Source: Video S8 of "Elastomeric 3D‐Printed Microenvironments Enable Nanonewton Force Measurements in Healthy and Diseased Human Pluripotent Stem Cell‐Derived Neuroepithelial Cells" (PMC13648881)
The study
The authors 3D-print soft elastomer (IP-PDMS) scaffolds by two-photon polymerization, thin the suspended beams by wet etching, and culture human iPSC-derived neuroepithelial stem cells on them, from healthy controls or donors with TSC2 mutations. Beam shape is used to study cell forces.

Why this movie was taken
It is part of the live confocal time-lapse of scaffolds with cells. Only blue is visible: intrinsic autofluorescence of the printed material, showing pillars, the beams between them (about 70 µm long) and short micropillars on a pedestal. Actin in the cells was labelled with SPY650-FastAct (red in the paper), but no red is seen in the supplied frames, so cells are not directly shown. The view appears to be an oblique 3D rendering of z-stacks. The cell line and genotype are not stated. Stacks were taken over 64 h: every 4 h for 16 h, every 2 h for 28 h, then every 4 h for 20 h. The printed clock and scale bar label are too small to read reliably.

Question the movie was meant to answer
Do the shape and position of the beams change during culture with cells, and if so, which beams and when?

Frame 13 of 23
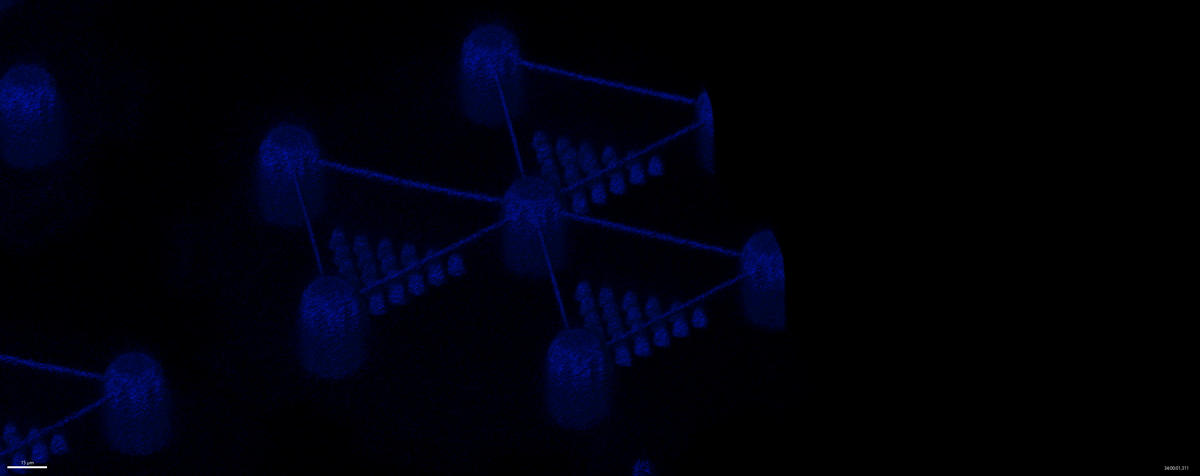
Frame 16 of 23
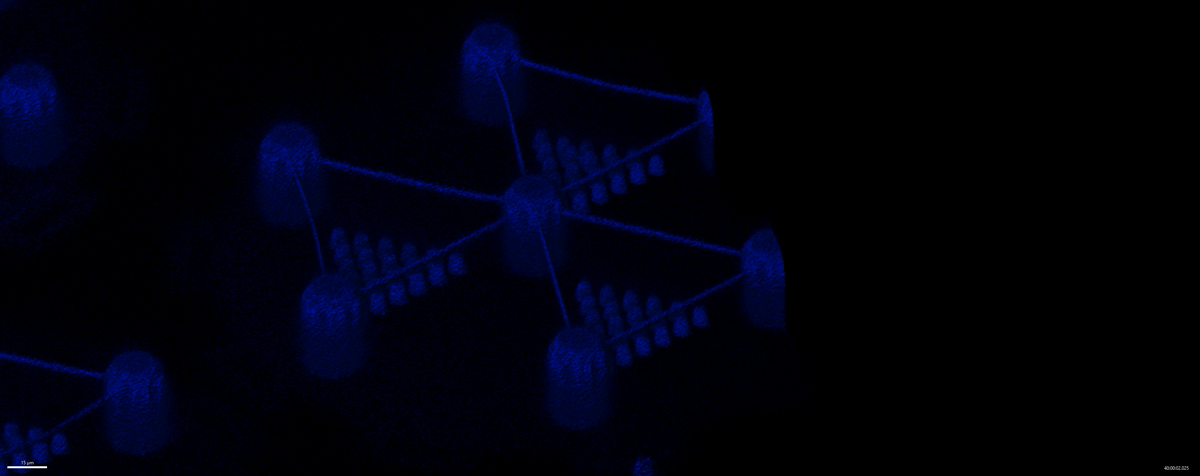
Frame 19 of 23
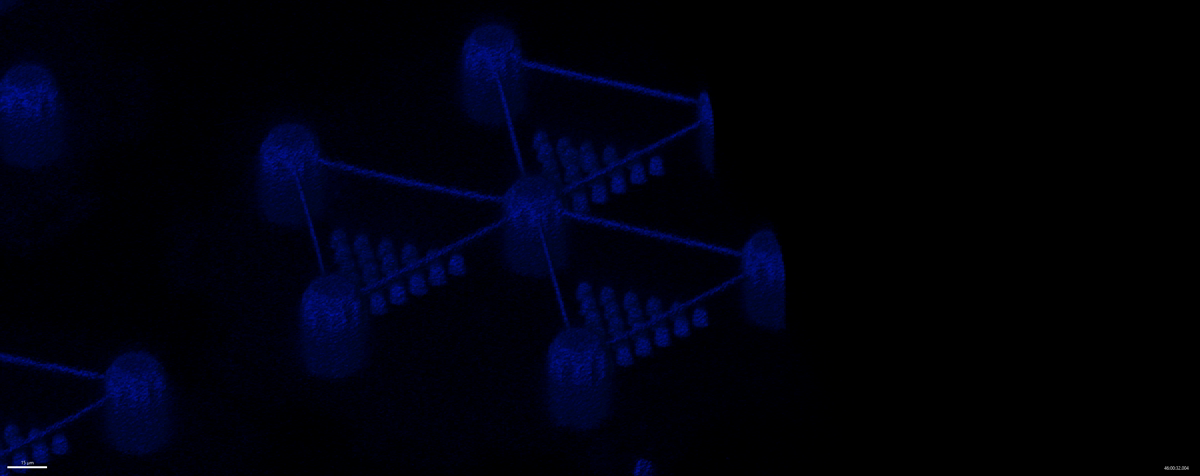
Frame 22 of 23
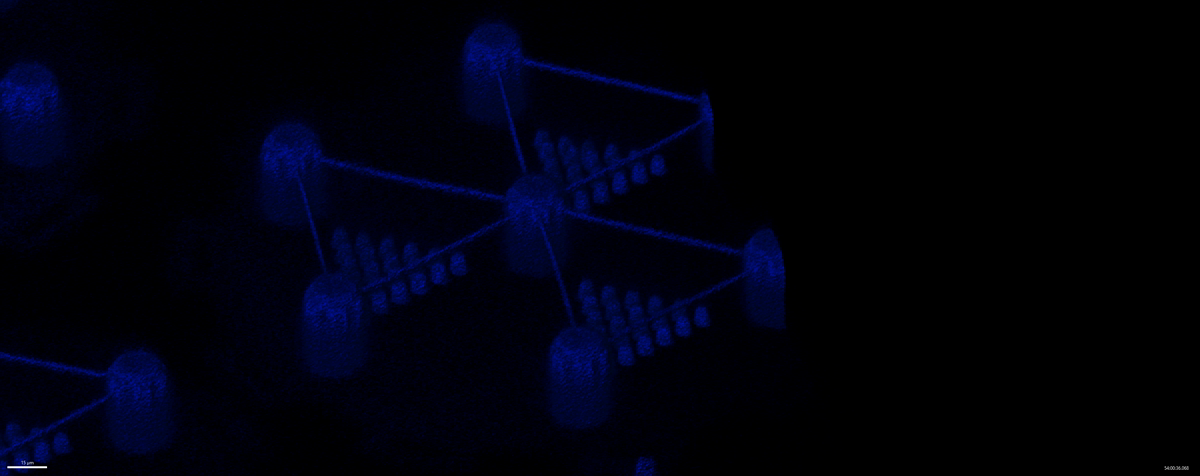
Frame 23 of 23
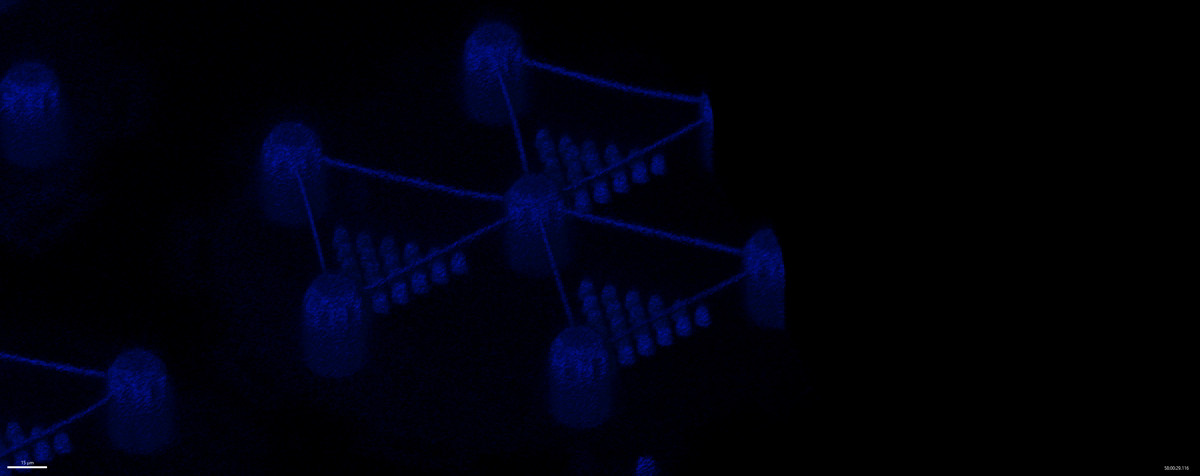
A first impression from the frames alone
The same pair of beams is bent, released and bent again in separate episodes. Frames show both beams bowed inward at 32 h, straight or nearly so by 34-38 h, bowed again at 40-44 h (about 2 µm in the long beam per the notes), straight at 46 h and bowed again at 58 h, between pillars that keep their spacing. The companion actin movie (Video S7) places an actin-rich cell across this corner in each loaded period. Inference: neuroepithelial cells pull in bouts as contractile bridges form, fail or relax, and re-form, rather than building force steadily. The background does not predict episodic loading. Intervals are uneven and sampling is 2-4 h, so no rhythm can be claimed.

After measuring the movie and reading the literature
Tiny beams bend, spring back, bend again
In one printed scaffold, two soft beams at one corner bent inward, straightened and bent again while human neural precursor cells occupied the corner, and the beams were often straight even though cells were still beside them, so a straight beam does not show that the cells have left or relaxed.

The tests that would settle the cause (myosin inhibitor, cell-free time-lapse, dense sampling, a second scaffold) cannot be run here: all six movies S3-S8 show one scaffold. What follows is one corner of it.

The observation holds. In the oblique movie two beams bow inward at 32 h, straighten, bow strongly at 40-44 h, straighten, and bow again at 58 h. The top view of the same sample gives in-plane peaks of 0.4, 2.1 and 1.0 um for the long beam and 0.7, 1.4 and 0.9 um for the steep beam. Before cells arrived both stayed within about 0.12 um of straight, and one beam stayed within 0.21 um throughout. Pillars drifted together, so drift does not explain it. Two of the three long-beam episodes rest on a single frame, and the release after 58 h is not seen. Three of nine beams show two or more inward episodes with a return near baseline.

The interpretation holds in part. The first reader took straight beams as failed or relaxed bridges. In fact, after actin arrives the long beam is straight in 8 of 13 frames; actin lies beside it in all 8 and on both sides in 7. The steep beam is also bent outward at 38 and 48-50 h, and a third beam reverses sign too: 2 of 9 beams. I infer that shape reports the balance of sideways pulls from moving cells. For: inner actin exceeds outer in 5 of 5 bent frames of the long beam and 6 of 6 of the steep beam, and the difference tracks deflection (0.65, 0.68) better than total actin (0.31, 0.05). Against: inner actin also exceeds outer in 4 of 8 and 4 of 4 straight frames; in outward frames outer actin wins in only 1 of 3; at 44 h the long beam is bent with little actin near it; total actin does better in 3 of 9 beams. The actin measure is therefore suggestive, not decisive. Contractile bouts within one cell remain possible.

The paper reports the core effect, elastic recoil over 2 h as cells migrate away, in text and Figure S13. In the text read I found no re-loading of one beam or sign reversal; main figure images were unavailable and S11, S12 and S14 were read by caption only. Time-varying pulls on suspended fibres are known in other cell types.

Verdict: real and well measured, but largely expected. The useful addition is a caution from this corner: a straight beam did not mean an absent cell. Whether those cells were pulling is untested.

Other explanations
1. The reader's version, pulling in bouts because bridges form, fail or relax and re-form (about 30%). For: release within 2 h (44 to 46 h) and changed actin arrangement each time; side-actin does not explain several straight frames, as relaxation could. Against: outward bending of the steep beam in 3 frames is not simple relaxation, and cells cannot be followed over 2-4 h gaps. The two ideas can both hold.
2. Cell division, rounding or exchange of cells causing release (part of either account; untested, no nuclear marker).
3. Imaging artefact: drift, rendering, brightness (under 3%). Against: seen in oblique and top views, a neighbouring beam stays within 0.21 um, pillars drift together.
4. Swelling or creep (under 3%). Against: reversible, beam-specific and signed; the paper's AFM stiffness is stable at 1, 24 and 53 h. No cell-free time-lapse was available to exclude it directly.

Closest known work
Nearest: PMC13648881 (source, opened): reversible loading and recoil as a cell migrates away. What is left as new: re-loading of the same beam in one scaffold, reversal of sign in 2 of 9 beams, and straight beams with cells still beside them.
PMC12557527 (opened in part): two-photon suspended fibres; contractility over time for single HUVEC, 3T3, macrophage and dendritic cells, with quick variations over 1-5 min in dendritic cells. Same readout; different cells and far faster sampling.
PMC7374753 (opened in part): fibroblast lateral protrusions pull neighbouring suspended fibres inward in minutes; angled protrusions act only briefly. Same inward pull; different cells and time scale.
PMC12494029 (abstract only): oscillating traction at focal adhesions. PMC9061871 (abstract only): traction in double-sided micropost arrays.
In 8 searches I found no paper on repeated loading of one suspended beam by human neuroepithelial cells.

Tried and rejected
Drift or rendering artefact: rejected using the top view and a non-bending beam. Total actin as driver: poor for the two named beams (0.31, 0.05), better than side bias for central-botR, botR-right and botL-central. Side bias as a full explanation: rejected as sufficient, because inner actin exceeds outer in 4 of 4 straight frames of the steep beam and 4 of 8 of the long beam. Spearman p values from t>=22 h (0.72, 0.75) discounted: cell-free frames and autocorrelation. Early dim oblique fits of shallow beams discarded. Matching Figure S13 to this scaffold: layout did not match, identity left open. No rhythm tested: three unevenly sampled episodes.

